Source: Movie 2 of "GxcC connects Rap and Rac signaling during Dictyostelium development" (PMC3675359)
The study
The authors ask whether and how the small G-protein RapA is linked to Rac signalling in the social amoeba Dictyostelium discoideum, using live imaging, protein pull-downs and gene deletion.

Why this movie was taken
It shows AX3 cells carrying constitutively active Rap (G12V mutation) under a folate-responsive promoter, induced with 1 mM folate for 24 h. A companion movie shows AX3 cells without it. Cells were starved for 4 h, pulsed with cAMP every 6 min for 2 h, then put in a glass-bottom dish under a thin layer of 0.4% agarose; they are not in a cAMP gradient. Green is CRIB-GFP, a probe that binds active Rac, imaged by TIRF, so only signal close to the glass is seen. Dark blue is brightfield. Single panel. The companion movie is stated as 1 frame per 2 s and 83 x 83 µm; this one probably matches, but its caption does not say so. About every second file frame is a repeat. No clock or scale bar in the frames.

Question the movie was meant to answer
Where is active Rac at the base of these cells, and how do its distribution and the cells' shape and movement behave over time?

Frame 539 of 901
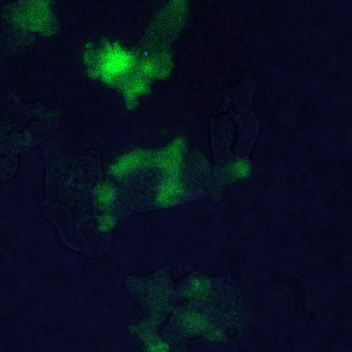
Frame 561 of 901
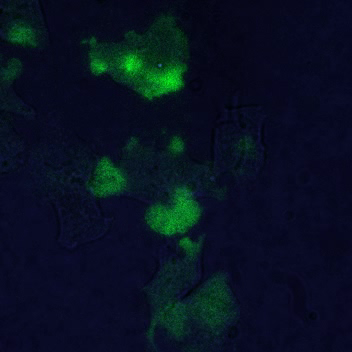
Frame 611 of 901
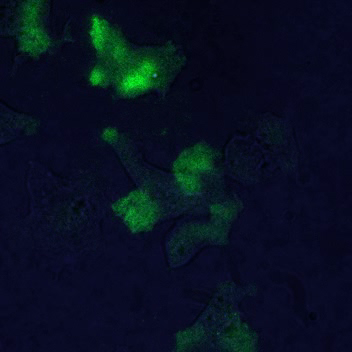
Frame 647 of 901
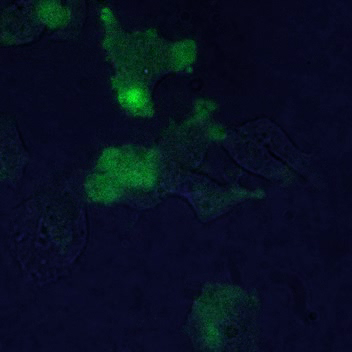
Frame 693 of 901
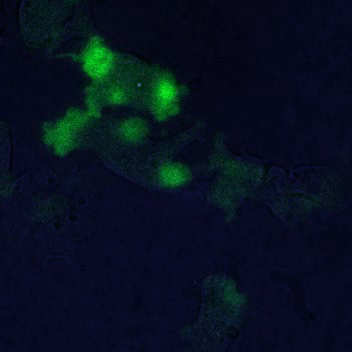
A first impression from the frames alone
Whole-base ring wave followed by a dark phase and reignition. Seen: a patch expands, opens into a striking ring (669), thins at the margin and goes dark. The bottom cell repeats ring, dark and reignition sequences, with a pause of about half a minute in one case on the companion's timing. Known: excitable Ras, PIP3 and actin waves occur in Dictyostelium. Inference: Rac takes part in a spreading-activation and delayed-inhibition cycle even though Rap-G12V stays GTP-bound, so the inhibition probably does not need Rap itself to switch off.

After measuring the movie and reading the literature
Rac activity rings sweep across Rap-activated cells
In one movie of amoebae carrying a permanently switched-on Rap protein, four patches of active Rac in three cells filled out, opened into a dark-centred ring and went out, and at some spots lit again about a minute later; this resembles a known type of cell-surface wave, and whether Rap's off-switch matters was not tested.

What was not tested comes first. Nothing here shows what switches Rac off. That needs Rap-GTP, Ras, F-actin and a membrane marker imaged together, and cells without wild-type RapA; none of it exists in this material.

The observation holds. Rap and Rac are small switch proteins; these cells are stated to carry Rap-G12V, which cannot hydrolyse its GTP, and a reporter marks active Rac on the cell base. I count four sequences in three cells where a filled patch opens into a dark-centred ring and dies: upper-left at 641-687, bottom at 31-75 and 441-489, central at 121-177. The reader's window in the upper-left cell contains two waves, the first only a C. The site relights after 705, as a crescent; one spot pulses at about 57 and 70 s intervals. The bottom cell is quiet for about 16-24 s, then relights as a patchy band. Times borrow the companion's frame interval.

In all four rings darkness begins in the middle and moves outward. Outer edges advance at 0.14-0.36 um/s and inner edges at 0.26-0.5 um/s, so the band thins. An early single-line result of equal speeds did not generalise.

A base lifting at its centre could mimic this. In four of four rings the hole settles at 15-22, about twice cell-free glass at 8-10, and stays there after the ring has gone; brightfield shows no ring in the upper-left cell. Lifting is unlikely but small gap changes remain possible.

The control shows no ring, yet this says little. My detector gave 12 events against none, but only 3 of the 12 were clear rings when inspected. With five times less cell area, fewer than one ring was expected in the control. That Rap-G12V causes the rings is therefore not established.

The paper describes large, highly motile patches that break up, and Figure 1A prints a ring-like patch at 288 s. It also says mobile Rac patches persist without GxcC. It does not name or time waves. Rac reporters in Dictyostelium basal waves are already published (PMC6413885), with RapGAP1 proposed as delayed feedback. What is left is small: such waves, timed, in three cells stated to express Rap-G12V. It hints, no more, that Rap's own off-switch may be dispensable; I put that at about 35%.

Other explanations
1. Base lifting at its centre (about 7%). For: no membrane marker. Against: the hole equals the dark attached base that remains afterwards in 4 of 4 rings, about twice cell-free glass; no brightfield ring in the one checked. The later rise from 18-20 to 22-25 in the upper-left cell could be a small gap change or released probe.
2. Probe or Rac depletion as the main off-step (about 10%). For: that same rise. Against: it is a few grey levels, and signal goes out first in the centre while the margin is still bright (4 of 4).
3. Macropinocytic or frustrated-cup patch (about 20%, not exclusive). For: active Rac overlaps Ras/PIP3 patches in cups, which share organisation with basal waves (PMC5154761). Against: no cup closure seen, but TIRF cannot settle it.
4. Rap acts indirectly, by flattening cells so a wave has room to open (about 40%). For: control cells are narrow. A size-matched test was tried and was uninformative.
5. Basal waves independent of Rap, from the axenic strain or agarose (about 30%, raised). The control shows none but has too little cell area to exclude it.

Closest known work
Nearest, PMC6413885 (opened, passages). Same: active-Rac probes PAK1-GBD and PakB-CRIB in propagating basal waves; RalGDS shows Rap-GTP in the waves; lowering the threshold makes waves spread symmetrically to the cell edge. It proposes RapGAP1 as delayed negative feedback. Differs: giant cells; no Rap-G12V in the passages read. Left as new: only that such Rac waves are seen and timed (4 rings, 3 cells) in cells stated to express Rap-G12V.
PMC5154761 (opened, passages): active Rac overlaps Ras/PIP3 patches in cups; SCAR rings around basal waves. No Rap-G12V there in what I read.
PMC11658709 (opened, passages): Rac1 rotations and oscillations, periods 140-200 s, at the cell perimeter.
PMC9563996 (opened, passages): basal waves filling the ventral cortex in high-Ras cells; cites Miao 2017 for inducing fan-shaped motility by raising Ras/Rap activity. Miao 2017 itself was not readable (tried id) and could already hold the remaining novelty.
PMC7465517 (opened, passages): Rap1-G12V said to give uniform Ras-GTP and pancake cells. Here Rac, a different protein, is patterned.
PMC6432713 (opened, passages): excitable Ras/PIP3 waves along the perimeter.

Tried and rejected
Hole-counting on segmented cells (110 cell-frames against 0) counts touching cells and clusters. Its size-matched version missed the visible rings. A first local ring detector returned nothing. The coarser one (12 events against 0) was checked by eye and only 3 of 12 were clear rings, so its contrast with the control is withdrawn. The claim of equal front and trailing speeds is withdrawn: it came from one line and four-ring measurement shows unequal speeds. Fixed-pixel on-times (median 24 against 18 s) and fraction quenched under the cell (0.57 against 0.43) differ little and are contaminated by cell movement.

